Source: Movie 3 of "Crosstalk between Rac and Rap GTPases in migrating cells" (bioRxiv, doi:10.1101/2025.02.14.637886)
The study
The authors express fluorescent activity sensors for small GTPases (Rap, Ras, Rac) in A431 cells, a human keratinocyte-derived cancer line, on fibronectin-coated glass. They compare sensor signals with movements of the cell edge and use light-based perturbations to test whether Rap and Rac influence each other.

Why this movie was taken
It shows example cells from the analysis of sensor signal at the cell periphery during protrusion and retraction. There are four panels, each a different cell: control sensor (top left; a fluorescent protein without a GTPase-binding domain), Rap sensor (top right), Ras sensor (bottom left) and Rac sensor (bottom right; Rac data come from an earlier study by the group). Green is the sensor; the Rap, Ras and Rac sensors bind the active GTPase at the plasma membrane. Magenta is a soluble volume marker; overlap looks whitish. TIRF microscopy images the attached underside of the cell. Frames are 10 s apart, for about 30 min; the clock is in h:min. No scale bar is shown.

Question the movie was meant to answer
Where in the cell is each sensor's signal relative to the volume marker, and how does it change, if at all, as the cell edge moves outward or inward?

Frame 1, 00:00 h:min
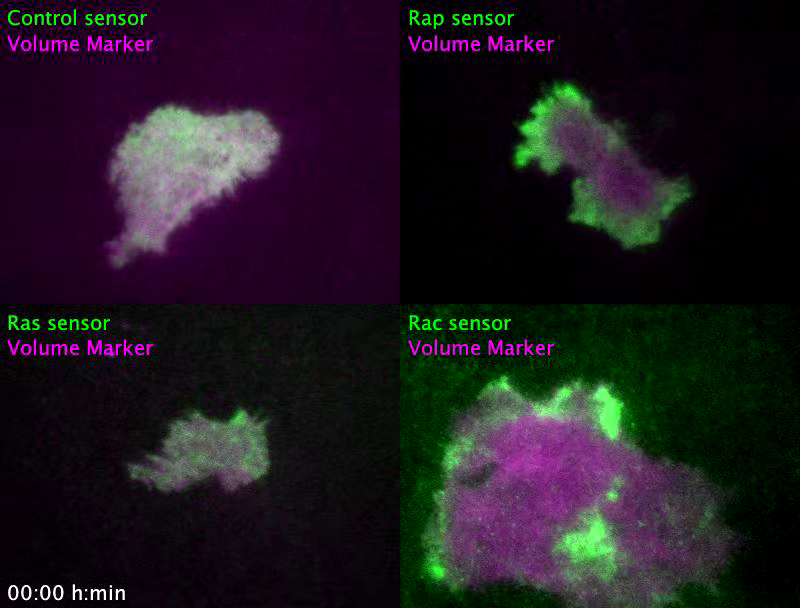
Each A431 cell crawls on fibronectin by pushing out thin actin-filled sheets, anchoring them through integrins and pulling other edges in. Small GTPases help direct this. Rac, when GTP-bound, is known to drive branched actin assembly through WAVE and Arp2/3; Rap is known to promote integrin adhesion, and Ras feeds growth and PI3K signalling. Sensors recruited from the cytosol by the active GTPase report where it sits on the basal membrane, while the volume marker shows how much cytoplasm lies within the thin TIRF layer. The experiment asks whether activity follows edge movement.

The control sensor, unable to bind GTPases, forms no rim: relative to the volume marker it is slightly lower at the margin than inside, so thin margins alone do not create enrichment. It does tilt about 1.2-fold away from the tail, which sets how large a difference must be before it means activity. Active Rap, by contrast, is enriched about 1.4-fold around both lobes of its dumbbell-shaped cell, most strongly along one scalloped margin, while the volume marker dominates the two lobe centres. Ras sensor is more even, with modest enrichment at some corners and spikes. Active Rac is concentrated in patches along one side of its broadly spread cell, plus one under the body, and is sparse along the opposite margin. Those Rap- and Rac-rich edges may be protruding, but one frame cannot show movement.

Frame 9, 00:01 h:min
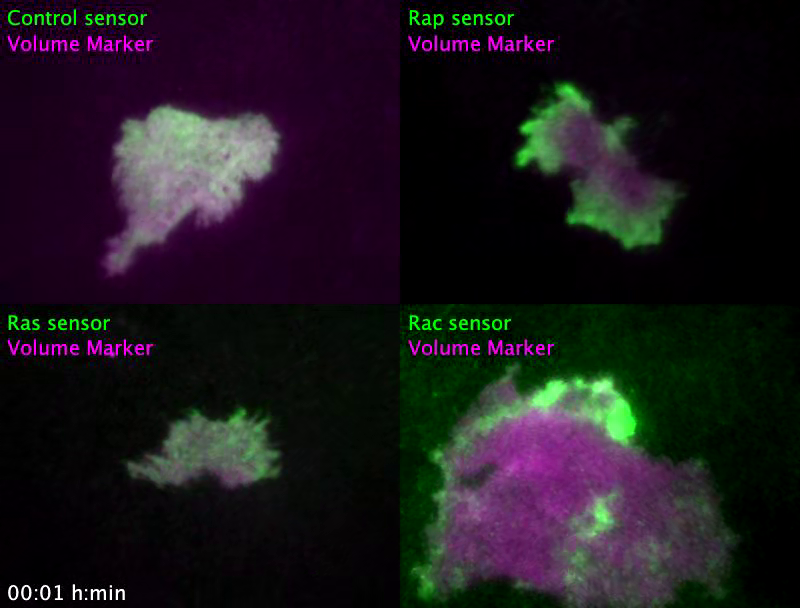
Active Rac is being rebuilt in patches in a little over a minute, and the edge moves with it. The brightest marginal patch swells and pushes outward, and the gap beside it fills into a nearly continuous Rac-rich rim. This fits Rac-driven actin assembly, although actin is not imaged. The neighbouring lobe loses Rac from its tip and narrows to a volume-marker-rich spike, so loss of activity there accompanies withdrawal. The patch under the body shifts as it shrinks: its original core falls to about half while a small satellite on the frontward side brightens by about half. The volume marker there stays steady, so the membrane has not lifted off; active Rac is probably being renewed at one end and inactivated at the other, with no cell edge involved.

The Rap cell keeps its enriched rim through smaller movements: a short Rap-positive projection brightens at its waist, while one corner of the other lobe draws in and dims. The Ras cell extends a spiky corner with only slight sensor enrichment. The control cell pushes out a rounded bulge beside its tail, and its sensor stays below the cell average there throughout, so protrusion alone does not produce Rac-like patches.

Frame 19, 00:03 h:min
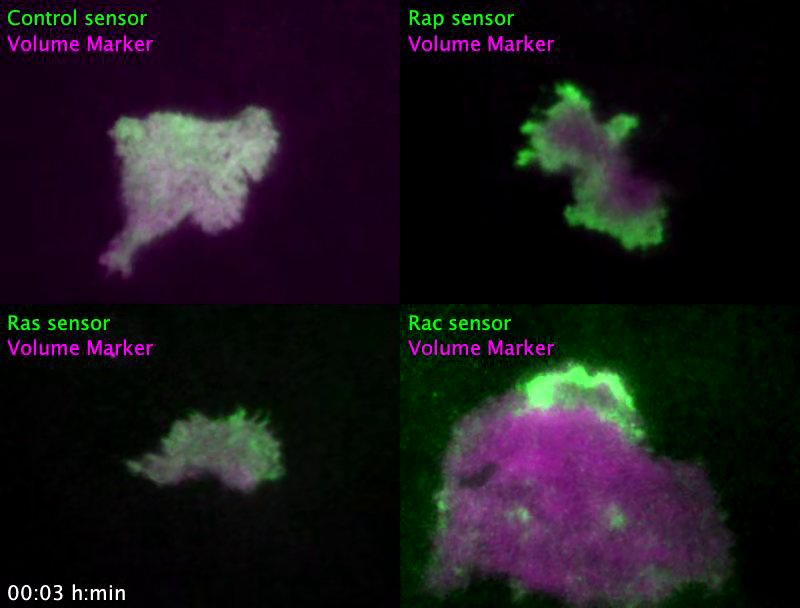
Active Rac is reorganising from separate patches into one crescent that follows the advancing edge. The large flank patch pushes out first, then empties from behind and along its side, while Rac activity fills in across the front. A Rac-poor zone is left behind the rim, so inactivation probably trails the advance, with local activation renewed at the margin. The neighbouring Rac-poor spike is drawn in, and the far corner beyond the volume-poor slit has lost its Rac patch, so activity is concentrating at the new front. Under the body, the shifted remnant shrinks, a second patch appears and fades within about a minute, and a third emerges near the end. Rac thus switches on and off locally without an edge, as an excitable circuit might.

In the Rap cell, the waist projection widens and gains Rap signal, while a Rap-poor corner of the lower lobe withdraws. The scalloped margin also draws in between tips that stay Rap-rich, so Rap activity does not simply vanish wherever edges retract. Ras stays modestly enriched along one end. The control cell extends both upper corners, and its bulge beside the tail, without a sensor rim; the corners are only as sensor-rich as that side of the cell already was.

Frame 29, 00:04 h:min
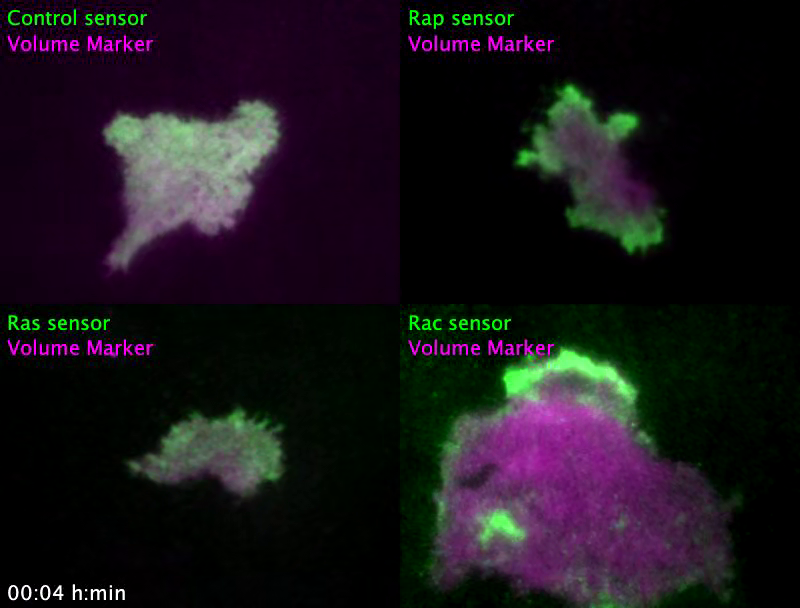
Active Rac is steering the advance sideways as well as outward. The Rac-rich crescent moves forward and toward one flank, where its brightest end leads. Its opposite flank dims and the volume-marker-containing zone behind the rim widens. This strengthens the idea that activation is renewed at the front while inactivation follows, perhaps through GAPs or another delayed inhibitor.

Under the body, one Rac patch spreads from a small spot into a broken cluster, then condenses into a bright patch, while the other shrinks to a point and nearly vanishes. Their opposite fates over the same minute argue for local control rather than a cell-wide rise or fall, and neither lies at an edge.

The Rap cell narrows as its Rap-poor lower flank and one scalloped tip withdraw, yet neighbouring tips and the lower corner stay Rap-rich. Ras changes little. The control cell extends an upper corner, closes a side cleft and shortens its tail without forming a sharp sensor rim.

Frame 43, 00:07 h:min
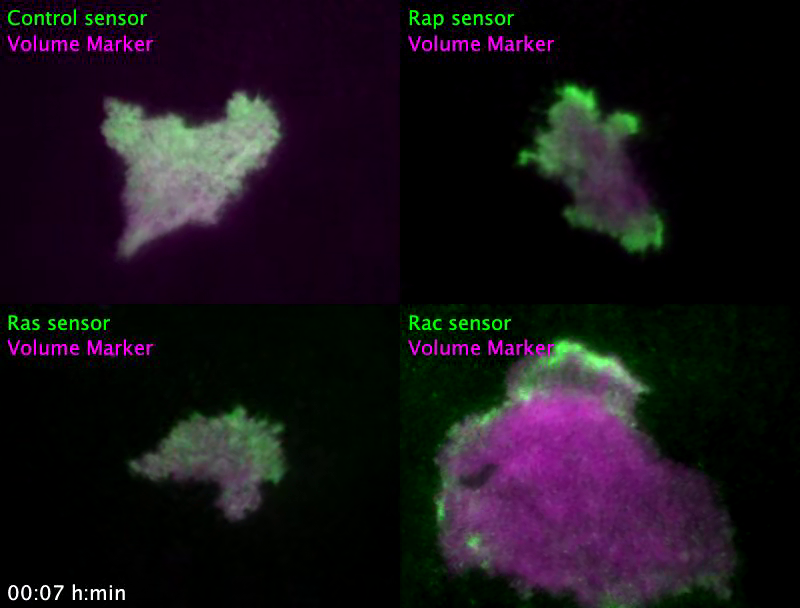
Active Rac is moving through the basal membrane as short-lived waves. The patch under the body enlarges, stretches toward the near margin, hollows into a broken ring and collapses to a dimmer spot near that margin, which starts to brighten again within about a minute. Its centre falls to about a quarter of its peak while the volume marker there stays constant, so the membrane has not lifted away. The emptied centre suggests a refractory zone where inactivation outpaces renewed activation, as expected of an excitable circuit. A second, fainter patch across the body flares and fades faster.

At the front, steering reverses: the flank that led the crescent loses its Rac within about a minute and stops advancing, while the opposite flank keeps Rac and pushes out. The Rac-depleted margin largely holds its place, so losing Rac need not trigger immediate withdrawal; adhesion may hold it.

The Ras cell extends a blunt lobe from its concave side in which Ras sensor is below the cell average, so this protrusion needs no Ras rim. Rap stays concentrated at tips with little movement. The control cell raises both upper corners while its tail shortens and the bulge beside it withdraws; its sensor keeps the same tilt toward the upper side through both, cautioning against overreading modest Ras enrichment.

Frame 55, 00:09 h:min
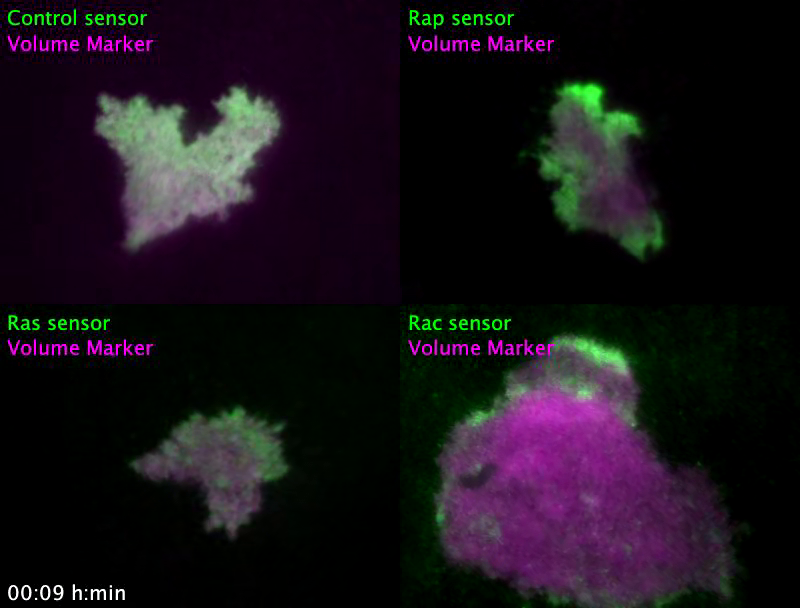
Active Rap is now expanding with protrusions. The concave flank between two Rap-rich tips fills outward in under two minutes, and the new lobe gains Rap from about the cell average to 1.4 times it. Rap keeps rising briefly after the spreading slows. Membrane spreading outside the old outline makes this more than a redistribution along a fixed edge. The Rap-rich end also widens and brightens. Rap probably helps newly spread membrane anchor through integrins, but adhesions are not imaged. Movement and Rap are not locked together, however: the lower corner draws into a point that edges outward as it loses Rap, and a thin Rap-rich tip on the scalloped side pulls in.

In the Rac cell, active Rac broadens along the advancing shoulder of the front lobe, while the adjoining pointed side tip draws in. Under the body, the small remnant flares for about half a minute, then spreads into a broken, dimming ring that fades almost to background without reaching the edge, supporting repeated local excitation with inactivation behind.

The Ras cell's blunt lobe keeps lengthening and becomes spiky without a strong Ras rim. The control cell deepens the cleft between its raised corners, and its sensor forms no comparable rim.

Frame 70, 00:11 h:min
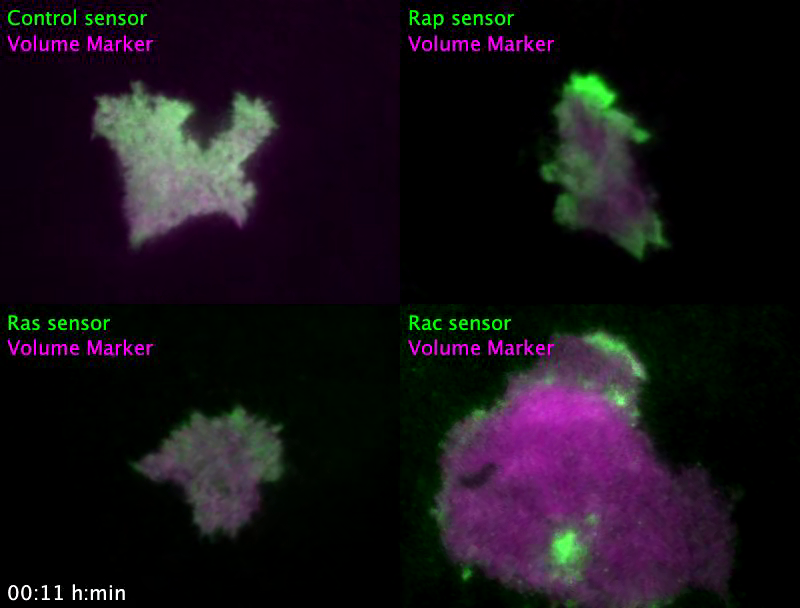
Active Rac reignites beneath the cell body, largely over the ground that held the cell's first patch and has since stayed near background for about eight minutes. A faint central spot lingers for over a minute, then fresh patches appear beside it and merge within tens of seconds into a bright cluster. Return to an old site, while the latest ring's site stays dark, fits positive feedback spreading into membrane that has recovered from inhibition. It also hints that some places ignite more readily than others. At the front, the Rac crescent thins and retreats to the shoulder that is still edging outward, while separate Rac foci concentrate on the lobe's flank behind it.

The Rap cell extends its Rap-rich end and draws out a side arm, while the opposite scalloped flank withdraws into rounded knobs that remain Rap-rich. Rap therefore marks both advancing and retracting tips, perhaps because adhesions persist there.

The Ras cell's lobe stops lengthening and widens instead, with little Ras enrichment. The control cell extends a lower corner and narrows one arm, without a sensor rim.

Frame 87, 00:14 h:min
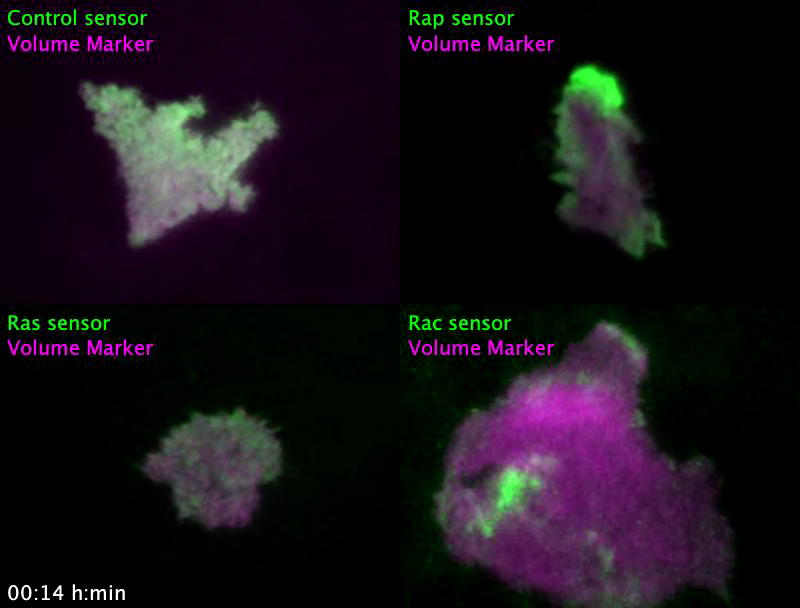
Active Rac jumps to a new site under the body as its last burst burns out. The bright cluster holds briefly, spreads into a broken, dimming arc and shrinks to remnants. As it fades, foci ignite well away from it, beside the volume-poor slit, and grow within about 30 seconds into a larger, elongated patch. The dark membrane between the sites argues for separate excitation rather than a continuous wave, perhaps because that region had recovered from inhibition.

At the front, the lobe narrows to a stub and tilts sideways: its Rac-poor flank is pulled in while the shoulder that keeps Rac goes on pushing outward. Rac on this rim is nevertheless thinning, so the advance continues on a shrinking Rac zone. The flank foci fade, and a faint Rac band appears briefly at the lobe's base.

The Rap cell's rich end swells into a cap as its side arm and flank knobs withdraw and dim, so Rap persistence on retracting tips is only temporary. The Ras cell rounds up, filling its concave side while its lobe and spike shorten, without a strong Ras rim. The control cell sharpens an upper corner, again without a sensor rim.

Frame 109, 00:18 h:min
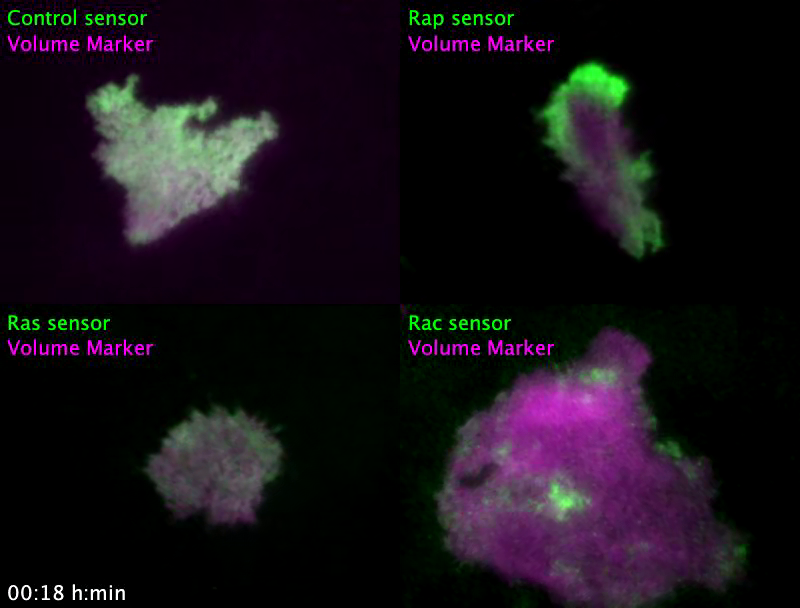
Active Rac now travels beneath the cell body and then re-ignites at the far side of its own wave. The patch beside the volume-poor slit swells, spreads inward as it dims, and breaks into an arc. Its inner side then condenses into a tiny ring-like focus, which enlarges while the slit side fades. This suggests spread into recovered membrane with inactivation behind, so local propagation adds to the separate ignitions. One of those occurs here too: a small patch near the opposite body margin flares and dies within about two minutes, unconnected to the wave.

At the front, the shoulder loses its Rac while a band flares at the lobe's base and wanes, yet the Rac-poor stub barely withdraws. Late on, Rac appears at the far flank and lower corner, where small protrusions emerge. Leadership may be shifting there.

The Rap cell pulls in its Rap-poor lower flank, then spreads Rap-rich membrane beside its cap and on the opposite side, again pairing Rap gain with protrusion. The control cell resorbs a side arm and bulges its opposite flank without a sensor rim. The Ras cell changes little beyond a small basal notch.

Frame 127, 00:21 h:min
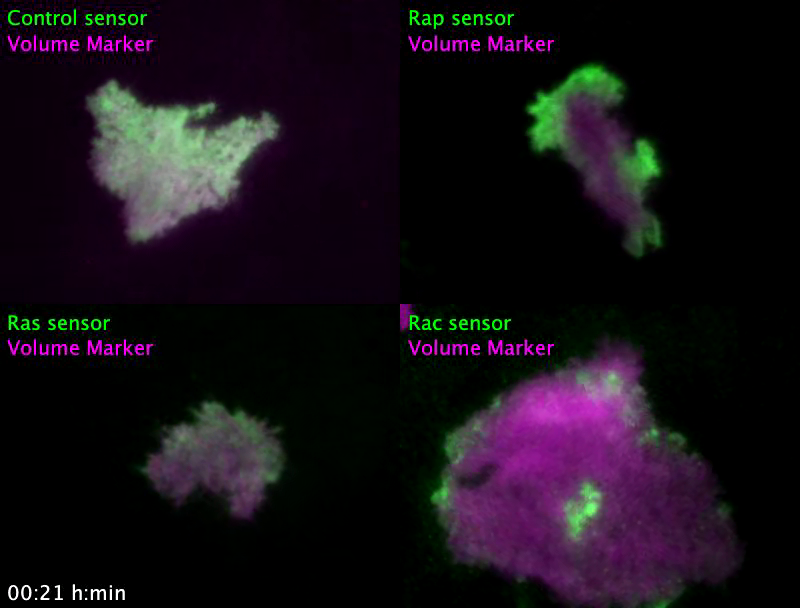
Active Rap is shifting from the end cap to two side lobes as both push outward. The cap thins and dims along its inner end, while the lobe beside it and the waist lobe opposite spread and brighten within about two minutes. The Rap-poor flank between them draws in and the far tip dims, so Rap again tracks local advance, probably through renewed activation rather than movement of existing Rap.

Under the Rac cell's body, the patch shifts and elongates but lasts nearly three minutes before loosening into clumps. Activation and inactivation may be closer to balance there than in the earlier bursts. The far flank keeps the advance it had begun: its Rac brightens for over a minute as the margin pushes out, then partly dims while the margin still creeps outward. The lower corner instead loses its Rac and edges back, so only one of the two candidate fronts persists. Rac also builds small bulges on the margin beyond the slit. The front stub shortens although Rac persists at its base.

The Ras cell's notch deepens as Ras-poor membrane withdraws, bending the cell into a crescent with only mild Ras bias toward its spiky convex side. The control cell bulges its flank without a sensor rim.

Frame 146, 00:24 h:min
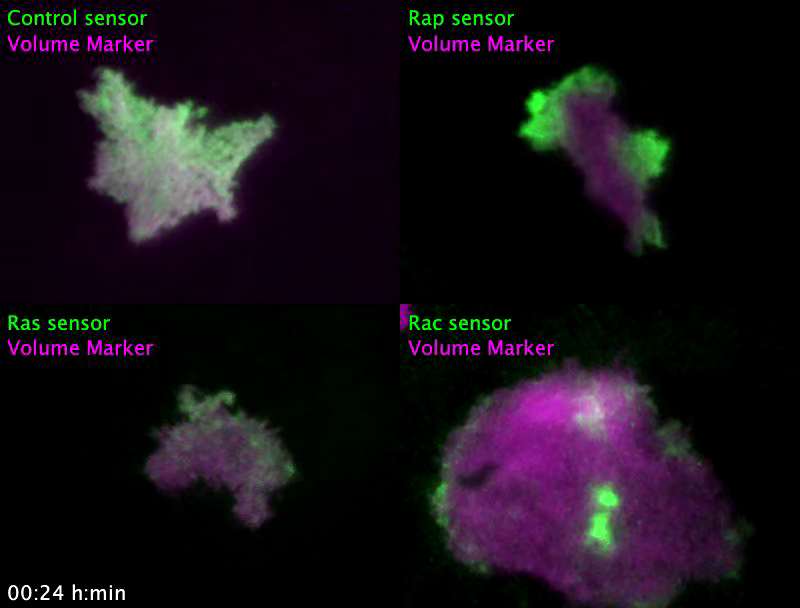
Active Rac re-ignites almost in place beneath the cell body, so the loosening seen earlier was a dip rather than the end of that activity. The clumps fade within about 30 seconds, reconnect as a thin strand slightly farther from the slit, then swell over the next two minutes into two bright foci. Local positive feedback probably recovered before inhibition could clear the site, unlike the earlier bursts that left dark membrane. One such burst still occurs toward the slit-side corner, where a spot flares and dies in about a minute. At the front, Rac condenses at the stub's base, then spreads and dims while the stub is absorbed into a rounded margin. Rac there therefore did not sustain that protrusion.

Active Rap remains concentrated in the two opposing side lobes as both advance, while the cap between them thins and narrows, strengthening the link between local Rap and spreading.

The Ras cell extends branched projections from its convex side with sensor at about 1.6 times the cell average, clearly more than its earlier blunt lobe. The control sensor is only about 1.2 times average at its own extending upper corner, so part of the Ras enrichment is probably real activity. Late in the interval the Ras cell's lower arm also lengthens, but Ras-poor.

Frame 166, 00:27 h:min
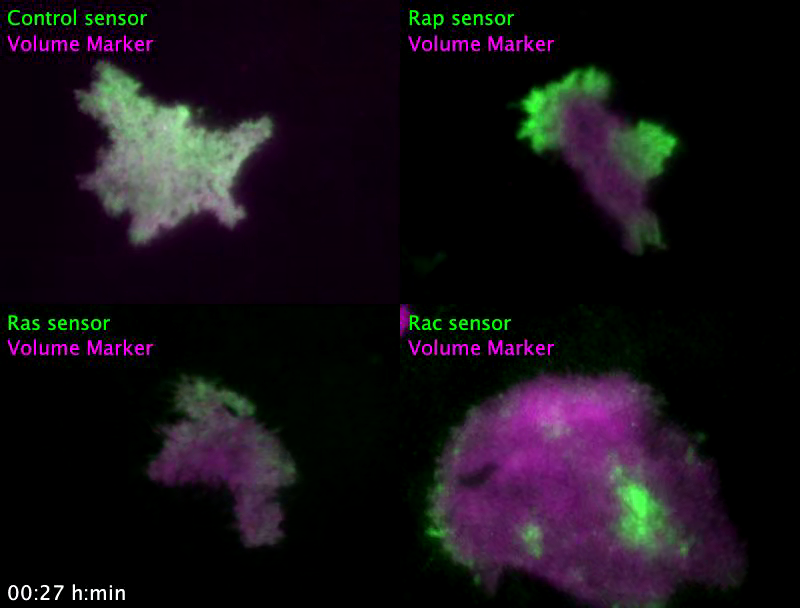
Active Rac beneath the cell body spreads and links up with activity coming from the former stub's base. One of the two foci dims while the other grows into an arc. The base patch loosens into clumps that extend inward, and within about three minutes the two join in a diagonal band. The band then loses its strand toward the base and settles into a broad patch farther from the slit. That shift fits activation moving into recovered membrane with inactivation behind it. A separate focus ignites closer to the slit and persists for about two minutes, so independent ignition continues too. Rac also lines the margin beyond the slit in small bulges, while the opposite flank's bulge dims and draws in.

Active Rap stays on the two lobes, which keep spreading but more slowly, the waist lobe by about a fifth, as their margins become more ragged.

The Ras cell lengthens its lower arm with Ras sensor below the cell average, while its branched projections, enriched 1.6 to 1.8-fold, broaden and partly merge around a gap. Protrusion thus occurs with or without Ras enrichment in the same cell at the same time. The control cell extends its upper corner and grows a small side spike without a sensor rim.

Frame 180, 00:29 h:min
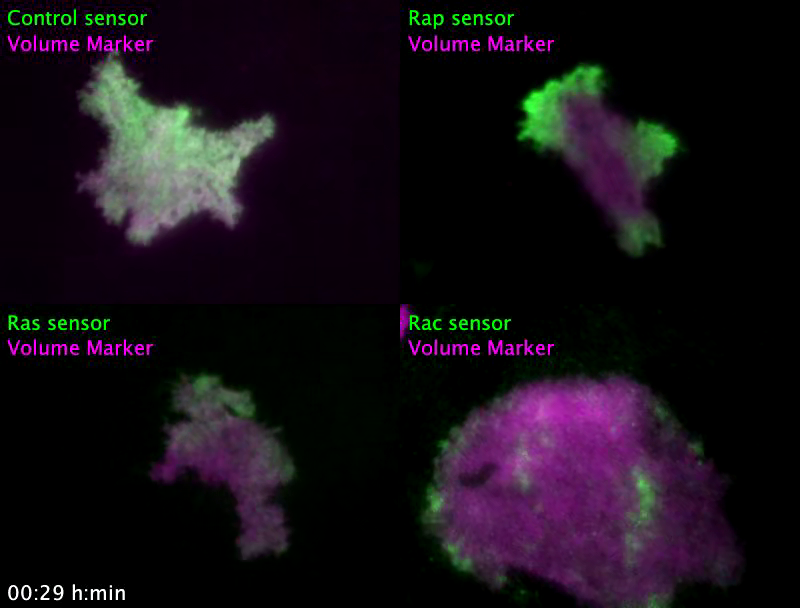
Active Rac beneath the cell body is burning out at its main site as it starts up elsewhere. A bright focus forms at the broad patch's inner end and merges with it, then the patch dims and narrows to a thin strand in about a minute. The smaller persistent focus has also faded. New, weaker foci appear beside the slit, in membrane that had been largely Rac-poor, and spread into a ragged string. Separate ignition after local recovery fits this better than a travelling wave, since Rac-poor membrane lies between. Active Rac still lines the margin beyond the slit, and spots also dot the opposite shoulder, where the edge pushes out slightly.

The Rap cell's two lobes stay enriched and nearly still, the waist lobe dimming somewhat as its growth stops, while its cleft far tip fills into a blunt foot that gains Rap by about a third with only slight spreading.

The Ras cell goes on lengthening its Ras-poor lower arm, which is now its main advance, while it pulls in its concave side and thins the neck of its projection, whose tips keep their Ras enrichment. The control cell narrows and extends its upper corner without a distinct sensor rim.

